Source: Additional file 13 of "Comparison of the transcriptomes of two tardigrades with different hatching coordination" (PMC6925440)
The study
The authors compare gene expression through embryonic and juvenile stages of two tardigrades, the limnic Hypsibius exemplaris and the terrestrial Ramazzottius varieornatus. They also expose eggs to the ecdysteroid 20-hydroxyecdysone or to fenoxycarb, a juvenile hormone analog, and examine development and hatching.

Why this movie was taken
It belongs to the high-concentration exposures (100 µM fenoxycarb in mineral water with 0.03% ethanol, 18 °C). The embryo was exposed for more than 24 h; the day exposure began (0 to 3 days after laying) is not given for this specimen. Embryos still in the egg at day 7 had the shell peeled off with a fine needle and were viewed by light microscopy. The species is not named in the caption, but only H. exemplaris received high concentrations. One specimen is seen in a single panel, with no fluorescent marker. No clock or scale bar is printed, and the frame interval is not stated.

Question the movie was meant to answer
After long exposure to the chemical, what state is the embryo in once out of its shell: is it alive or dead, and how far has its body formed?

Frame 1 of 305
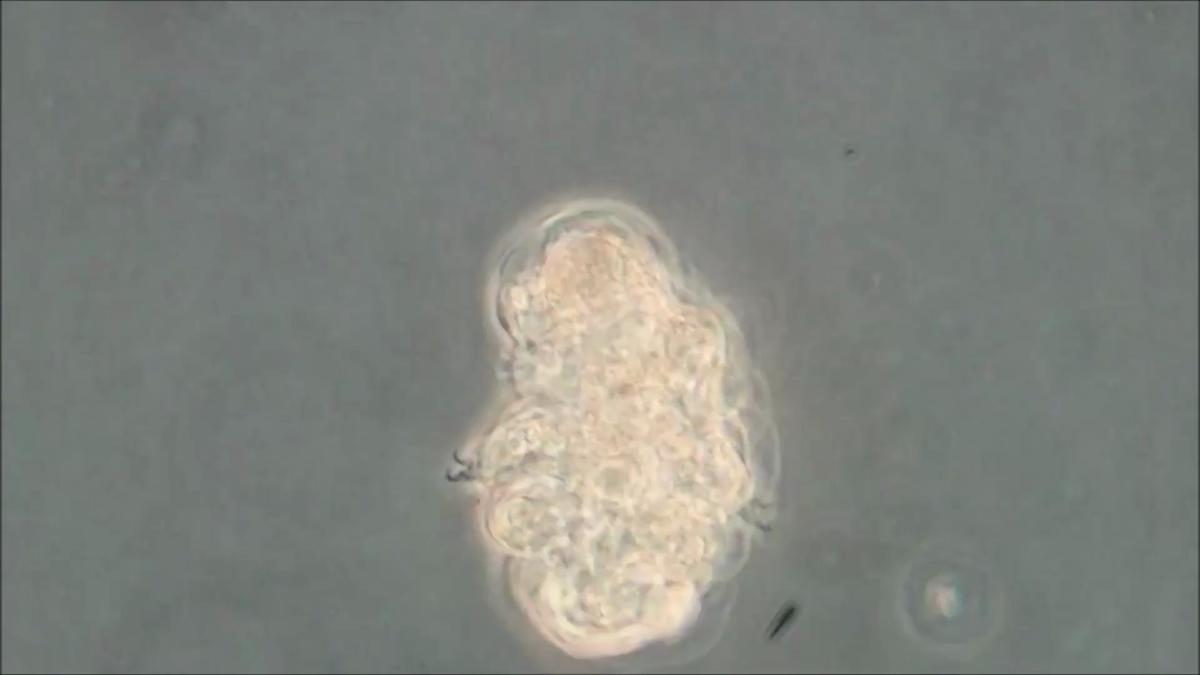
This is a tardigrade embryo, almost certainly *Hypsibius exemplaris*, freed from its eggshell at day 7, when most untreated eggs would be expected to have hatched: development takes 4–5 days at 20 °C, although one radiation study saw hatching spread over days 4 to 10 [PMC4514856]. In normal development the embryo forms a head and four leg-bearing segments. Its epidermis secretes the cuticle, leg glands make the claws, and the head builds a mouth tube, stylets and a sucking pharynx. Muscles anchored to the cuticle, driven by a chain of ganglia, then move the legs and help the animal hatch. Fenoxycarb mimics juvenile hormone, which in insects restrains the metamorphic response to ecdysteroids; whether tardigrades have an equivalent pathway is uncertain, and 100 µM could simply be toxic.

Body formation has gone far: the trunk bulges into limb lobes, and dark, curved, hardened claws project from both flanks, so leg patterning and claw secretion took place. A thin transparent cuticle stands away from the tissue at one end and along one flank, though phase halos exaggerate the gap. Inside, rounded cells and granules crowd the body, and I cannot make out a clear mouth tube, stylets or pharynx, which may be missing or merely hidden. The body is squat and bunched. One frame cannot establish life; coordinated bending or leg movement would show working muscle and nerve.

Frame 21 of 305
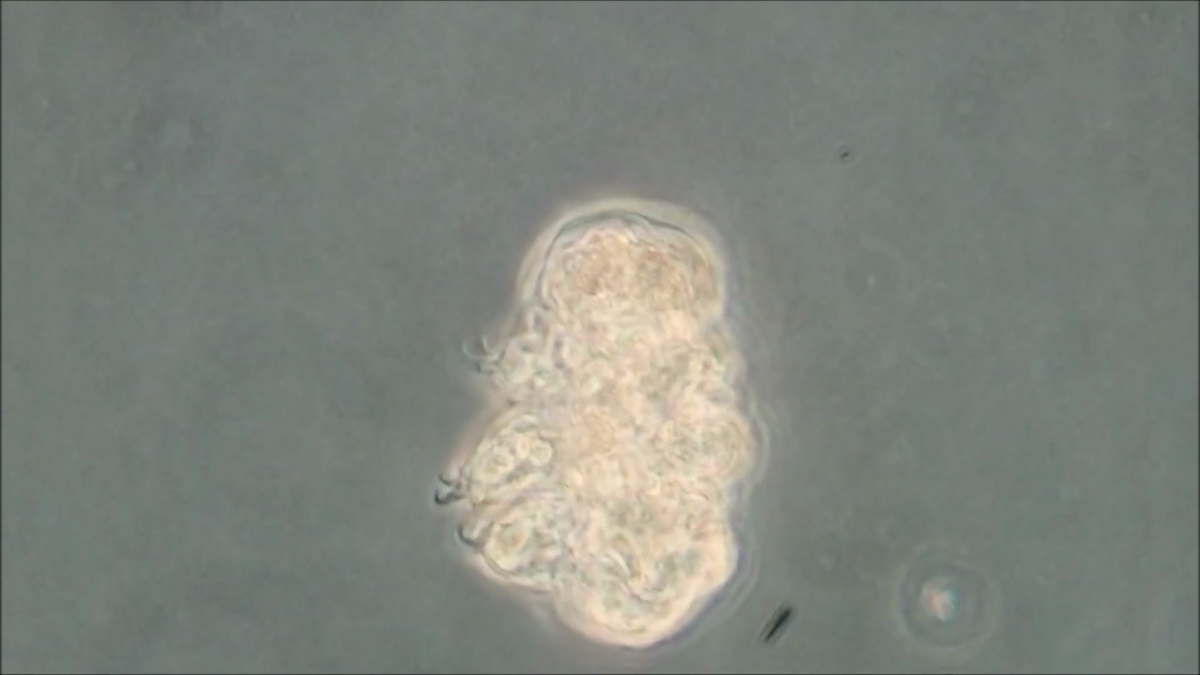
The embryo is very probably alive: it bends and rolls under its own power, so at least some muscles contract and at least some nerve control probably works. The blunt, rounded end swings away from the flank whose claws stay in view, by about a tenth of the body's width, and the opposite end shifts the same way by less. The middle of the trunk and a free rounded particle beside the embryo hardly move, which argues against simple drift. Longitudinal muscles on the far flank are probably shortening, so the clawed flank arches outward.

The legs also change. The claws on the opposite flank slip from view early, as the trunk turns. Later the middle leg reaches outward, a second set of claws clears the leg behind it, and a third appears on the leg nearest the rounded end.

In tardigrades, slender muscles pull on the cuticle and pressurised body fluid pushes the legs back out; the same mechanics probably operate here. Three clawed legs on one flank confirm serial limb patterning. The feeding apparatus remains unresolved, so survival does not yet mean complete development, and I cannot yet say which end is the head.

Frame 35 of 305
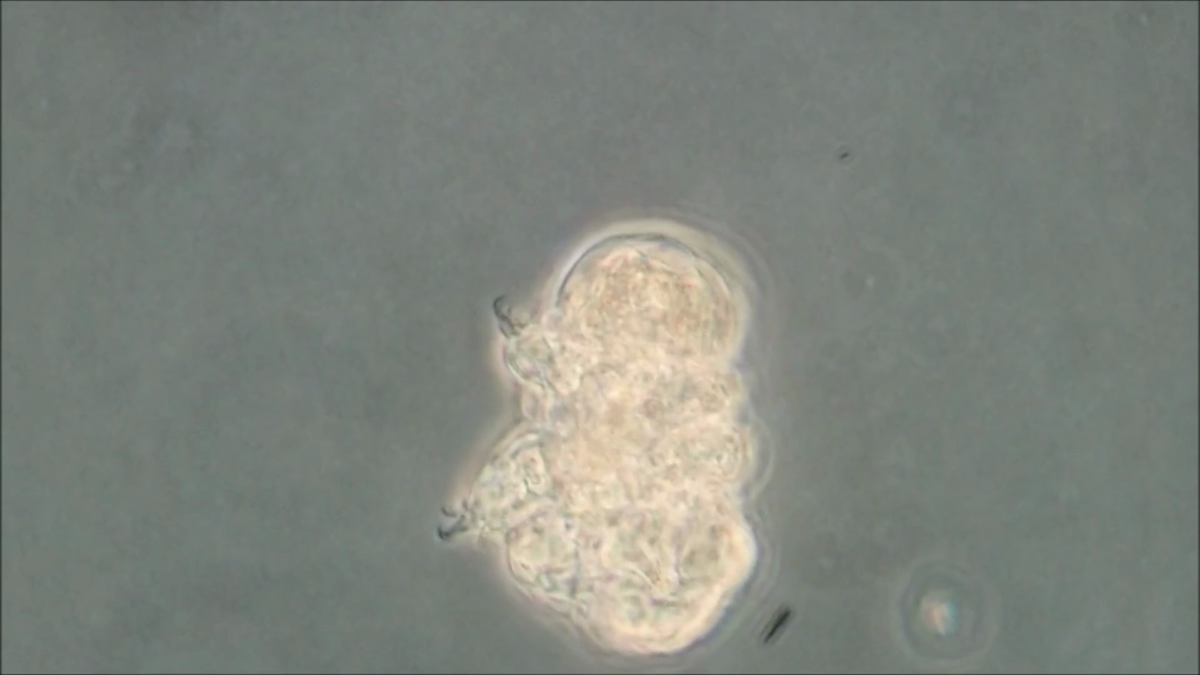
The embryo is moving individual legs, which strengthens the case that it is alive. The leg nearest the rounded end swings toward that end, turning its claws from pointing outward to pointing along the body, mostly around the middle of the interval, and then largely holds the pose. Further back, the middle leg's claws draw in first. A clawed tip then reaches out again, probably the same leg, while the leg behind loses its claws from view, either tucked in or out of focus. Neighbouring legs doing different things at once is hard to get from drift or rolling alone.

In tardigrades, each leg has its own set of muscle cells supplied by its segment's ganglion, so at least some of that circuitry probably formed and works here. The rounded end leans still further from the clawed flank, continuing the earlier bend, while the trunk shortens slightly, by about 4%. The free particle does not move sideways, so the lean is the animal's own, and longitudinal trunk muscles, stronger on the far flank, are probably still contracting. No mouth tube or stylets can be made out yet.

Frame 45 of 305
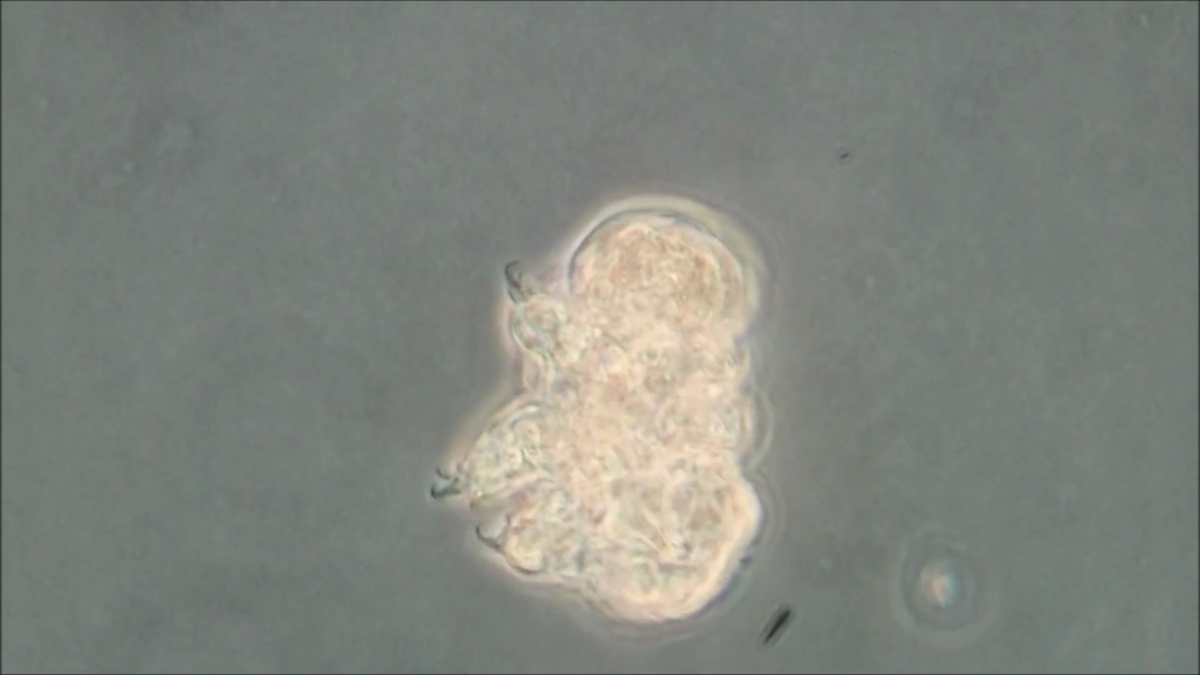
The embryo is pushing out its hindmost visible leg, more evidence that separate legs are under muscular control. This leg's claws, hidden before, appear early beside the middle leg. The tip then moves outward, and a cleft opens between the two legs as the hooks come clear. The middle leg stays extended and the leg nearest the rounded end keeps its forward-pointing claws, so a change of focus or a whole-body roll explains this poorly. Relaxing retractor muscles and body-fluid pressure probably drive the extension.

The embryo also shifts toward its rounded end, but the free particle nearby shifts almost equally, so this is probably flow or stage movement, not walking. The dark specks stay put and probably lie on the optics. Fine lines converge within the opposite end, but I cannot tell folds or muscle from feeding structures. In the last frames a small dark point, perhaps a claw tip, shows on that end's margin, away from the three visible legs. Which end is the head remains uncertain.

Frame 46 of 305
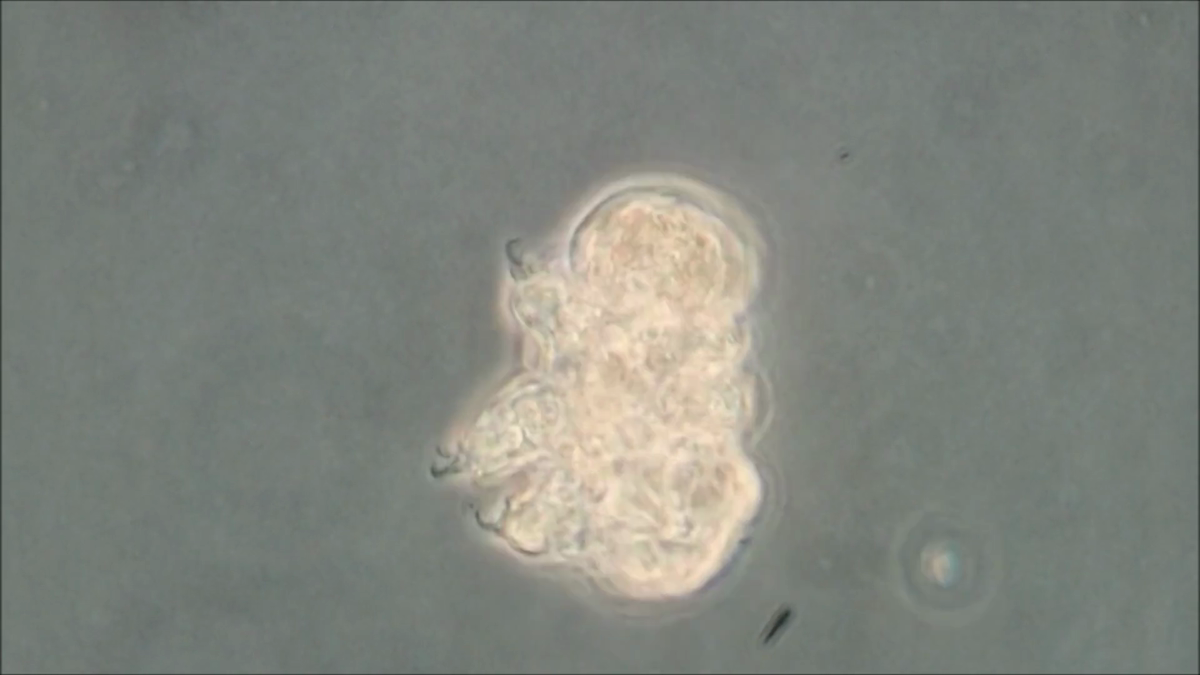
The embryo holds its pose over this single frame step, with no clear new muscle action. The whole body jumps toward its rounded end, but the legs, trunk and free particle all shift by nearly the same amount, so the specimen is being carried by stage movement or flow and is not walking. The specks that stay behind are therefore probably on the optics, as suspected.

The middle leg and the leg nearest the rounded end keep their claws at the same angles. The hindmost visible leg may reach out very slightly further, with a faint extra claw point at its tip, but this is too small to call a movement. Its extension is at least maintained, which probably means its retractor muscles remain relaxed while body-fluid pressure holds the leg out. The converging lines inside the opposite end travel with the body and still cannot be identified as a feeding apparatus.

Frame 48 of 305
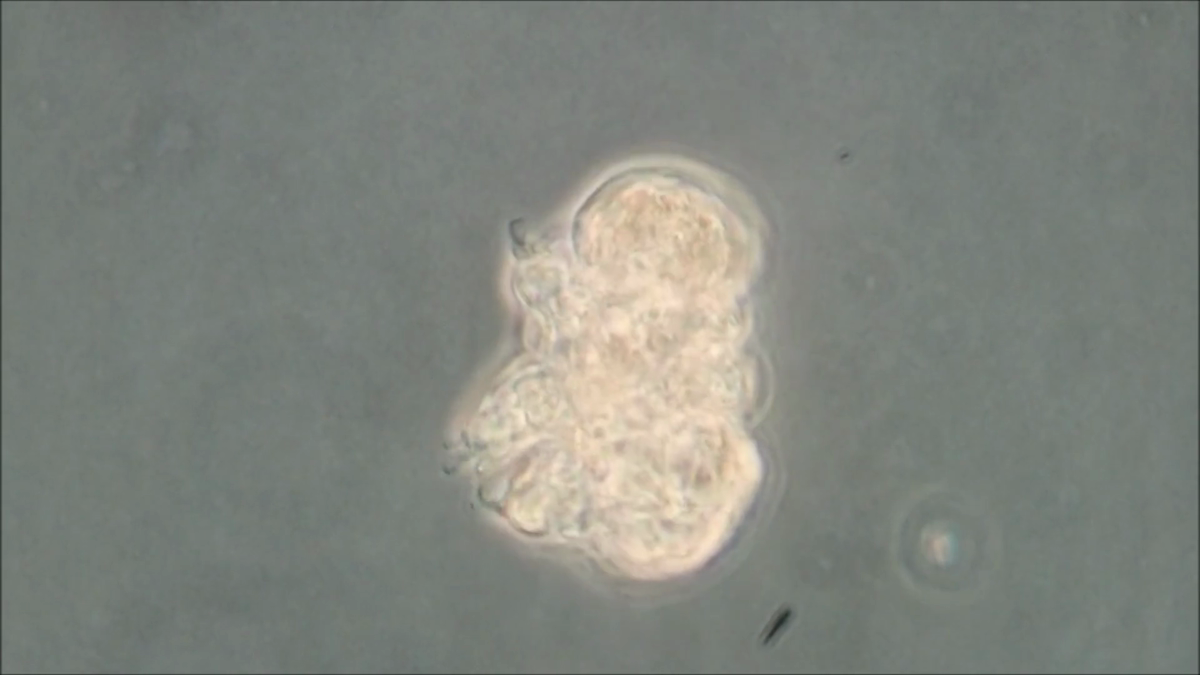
The middle leg draws in and swings back toward the hindmost visible leg, probably because its own muscles contract. Between the first two frames the whole embryo is still being carried along with the free particle, its pose unchanged. In the last step the middle leg's claws break from this shared motion: they shift inward and lag behind the trunk, and the cleft between the two legs narrows. The claws also fade and split into separate points, so the tip has probably turned or left the focal plane, which could exaggerate the shortening.

The hindmost leg's claws pull in slightly too, while the leg nearest the rounded end simply rides with the body. This local change, within one frame step after a steady hold, fits a brief contraction of muscles pulling on the leg cuticle better than passive drift. It supports the embryo being alive, but adds nothing about whether the feeding apparatus formed.

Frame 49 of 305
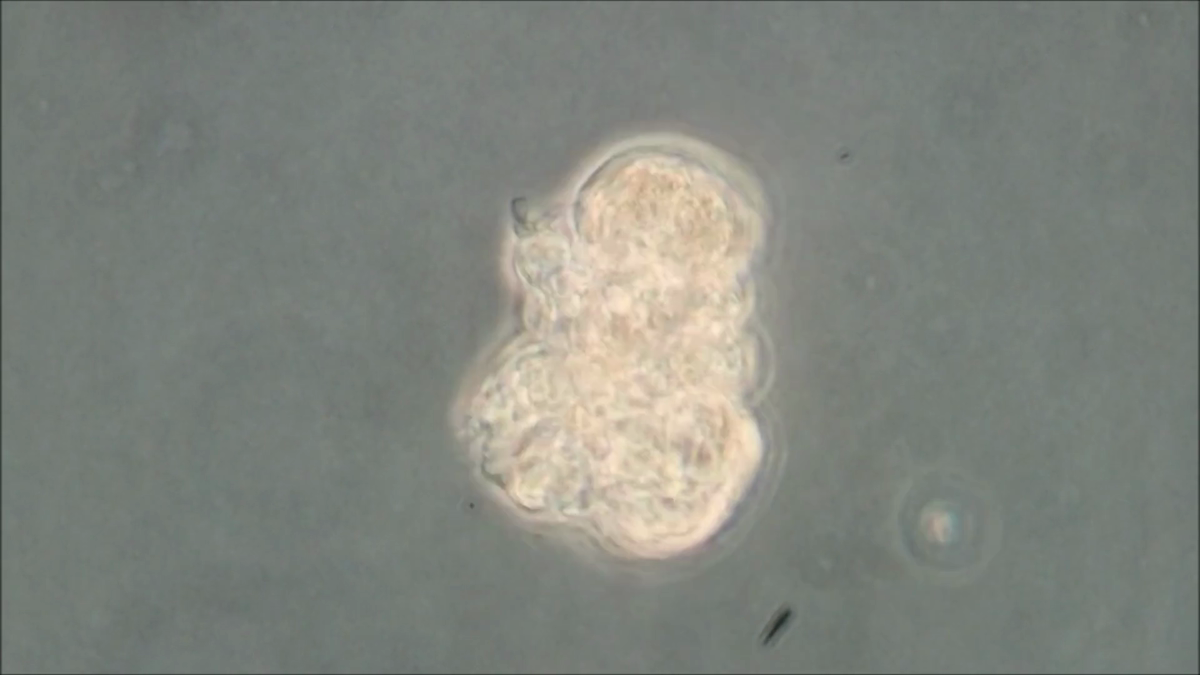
The middle leg keeps withdrawing, so the pull seen in the previous step has grown into a fuller retraction. Its separate claw points, which stood clear of the outline, are now drawn against a blunt, rounded leg tip, where only faint remnants show. The cleft beside the hindmost leg has nearly closed. Some fading could come from claws tipping out of focus, but the leg's outer contour has also become stubbier, which defocus alone explains less well.

The hindmost leg keeps its dark claw edge close to the body, and the leg nearest the rounded end simply rides along with its claws unchanged. The trunk keeps its length while embryo and free particle are carried together, so general body shortening is unlikely to be what draws the leg in. Retractor muscles within that leg probably still hold tension, folding the flexible cuticle inward. This supports the embryo being alive with working leg muscle; the feeding apparatus remains unresolved.

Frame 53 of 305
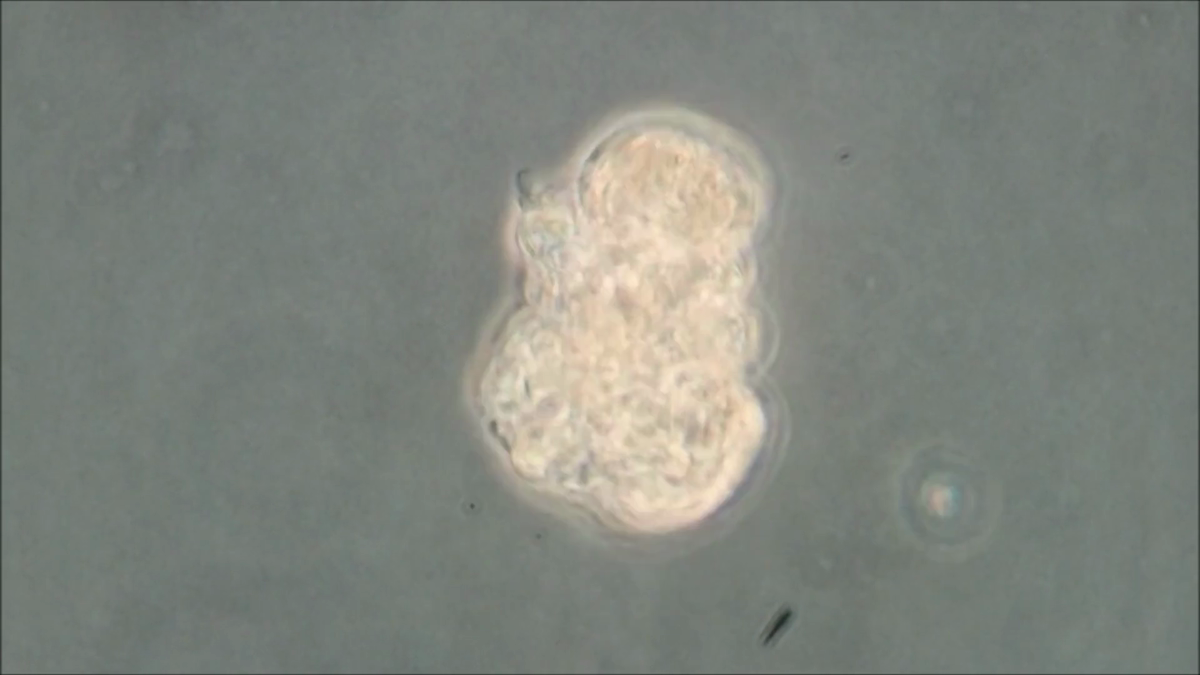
The middle leg completes its withdrawal, its claw points folding in or turning out of view so that this stretch of flank becomes smooth and rounded. The retraction is uneven: small claw remnants persist at the tip, changing little, then vanish in the last frame step as the outline draws in toward the trunk. The hindmost leg keeps only a short, dark claw edge, now pressed close against the body and shifted slightly further toward the rounded end than the free particle, so it probably moves a little too. The leg nearest the rounded end holds its claws as before, which argues against whole-body contraction.

Retractor muscles are probably still shortening, pulling the soft leg cuticle inward against fluid pressure. However, internal granules and the folds at the opposite end also soften in that final step, so a slight roll or focus change may exaggerate the effect. The embryo still appears alive, but no feeding apparatus can be identified.

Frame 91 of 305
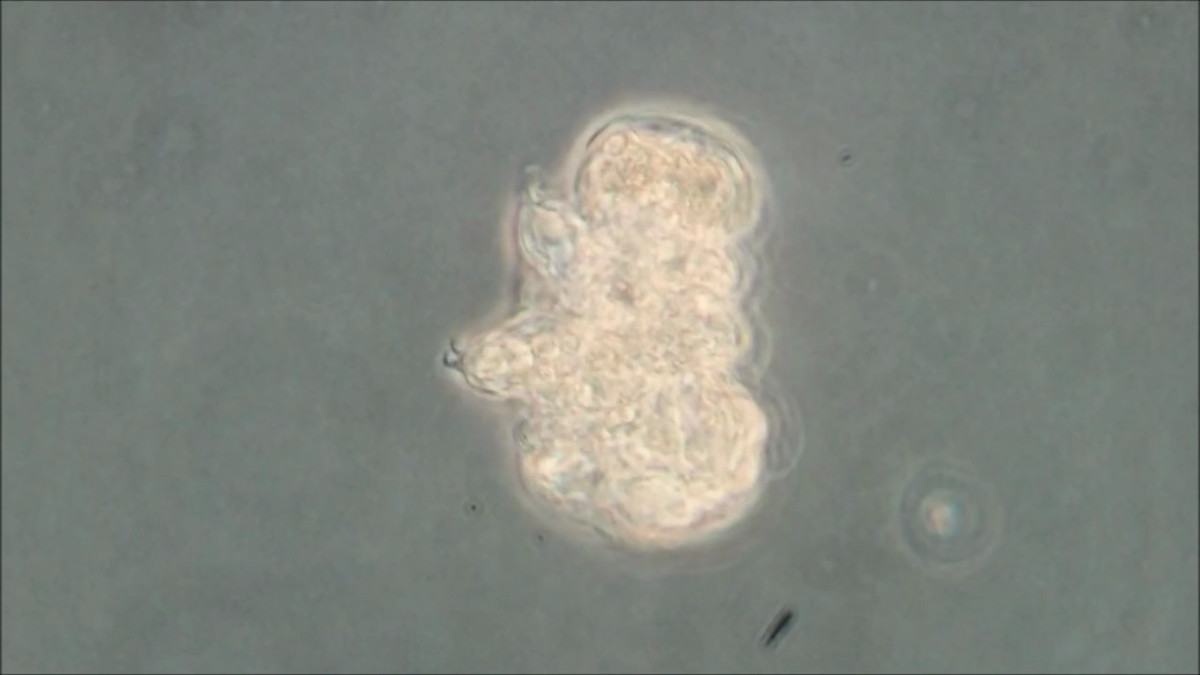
The embryo thrusts its middle leg back out, so the previous withdrawal was reversible and the limb still works. The claws reappear early at a pointed tip, and the leg quickly extends well clear of the trunk. It then stays out while the tip swings gradually toward the rounded end, with only small claw wobbles. Relaxing retractors and body-fluid pressure probably unfold the leg, while uneven pull by the remaining muscles steers it. Rounded bodies, perhaps epidermal, gland or storage cells, become clear inside the extended limb.

The claws emerge beside the dark edge of the hindmost leg, but that edge stays behind on the flank as the limb extends, so the moving limb is very probably the middle one. The trunk also lengthens slightly relative to the free particle's drift, consistent with relaxing longitudinal muscles, though a slight roll could contribute. The leg nearest the rounded end reaches a little further toward that end and its claws blur. Life looks well supported, but the feeding apparatus remains unresolved.

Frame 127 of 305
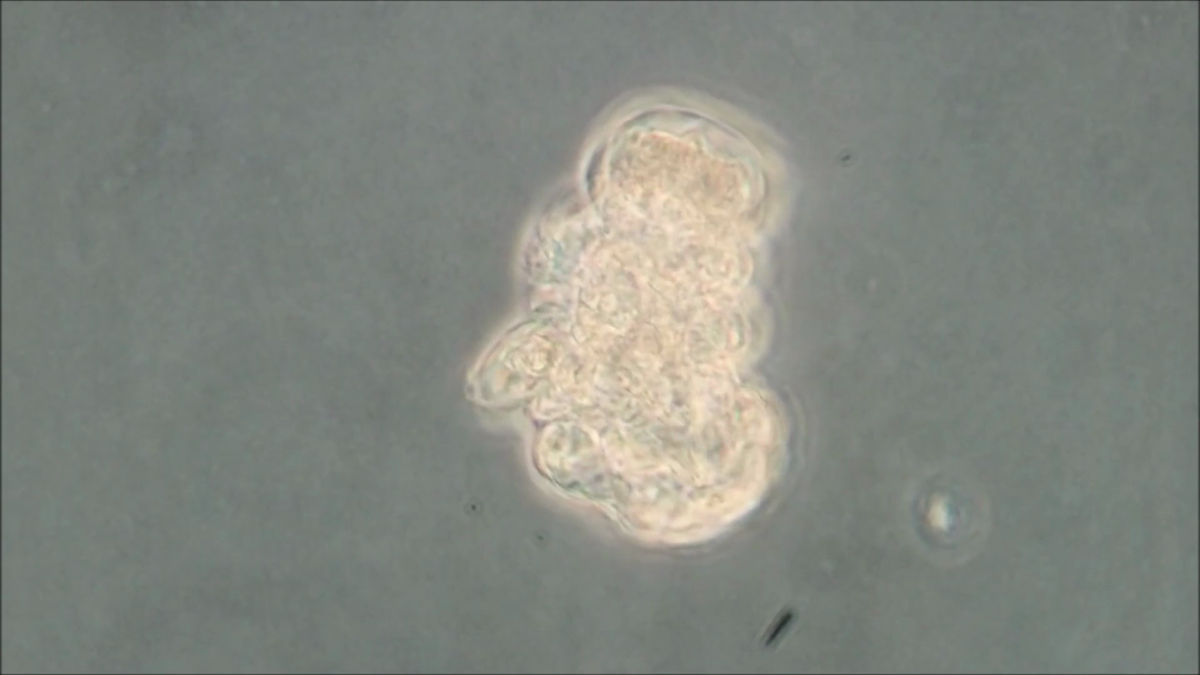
The embryo runs its middle leg through a second cycle of withdrawal and extension, so its leg muscles can contract, relax and contract again. The outstretched leg pulls in first, quickly hiding its claws against a blunt tip. It then pushes out again along a different path, its claws now aimed away from the rounded end. Finally the claws fade and fold away while the leg itself stays out, so the tip probably retracts or tilts out of focus independently of the limb base. A cleft now sets off a rounded lobe behind it, the next leg tucked in. The leg nearest the rounded end swings its claws outward, then loses them from view.

Late in the interval a cluster of pale hook-like points pokes out at the end opposite the rounded one, then fades. These are probably out-of-focus claws. They may belong to the last leg pair, which in *H. exemplaris* is turned backward [PMC6837179] and would make this the tail, or to a leg of the hidden flank.

The free particle barely moves, so the trunk's lean and partial roll are probably the embryo's own. At the rounded end the tissue stands further from its transparent cuticle, perhaps because the body is shifting inside a loose cuticle, although rolling or refocusing could add to this. No feeding apparatus is identifiable.

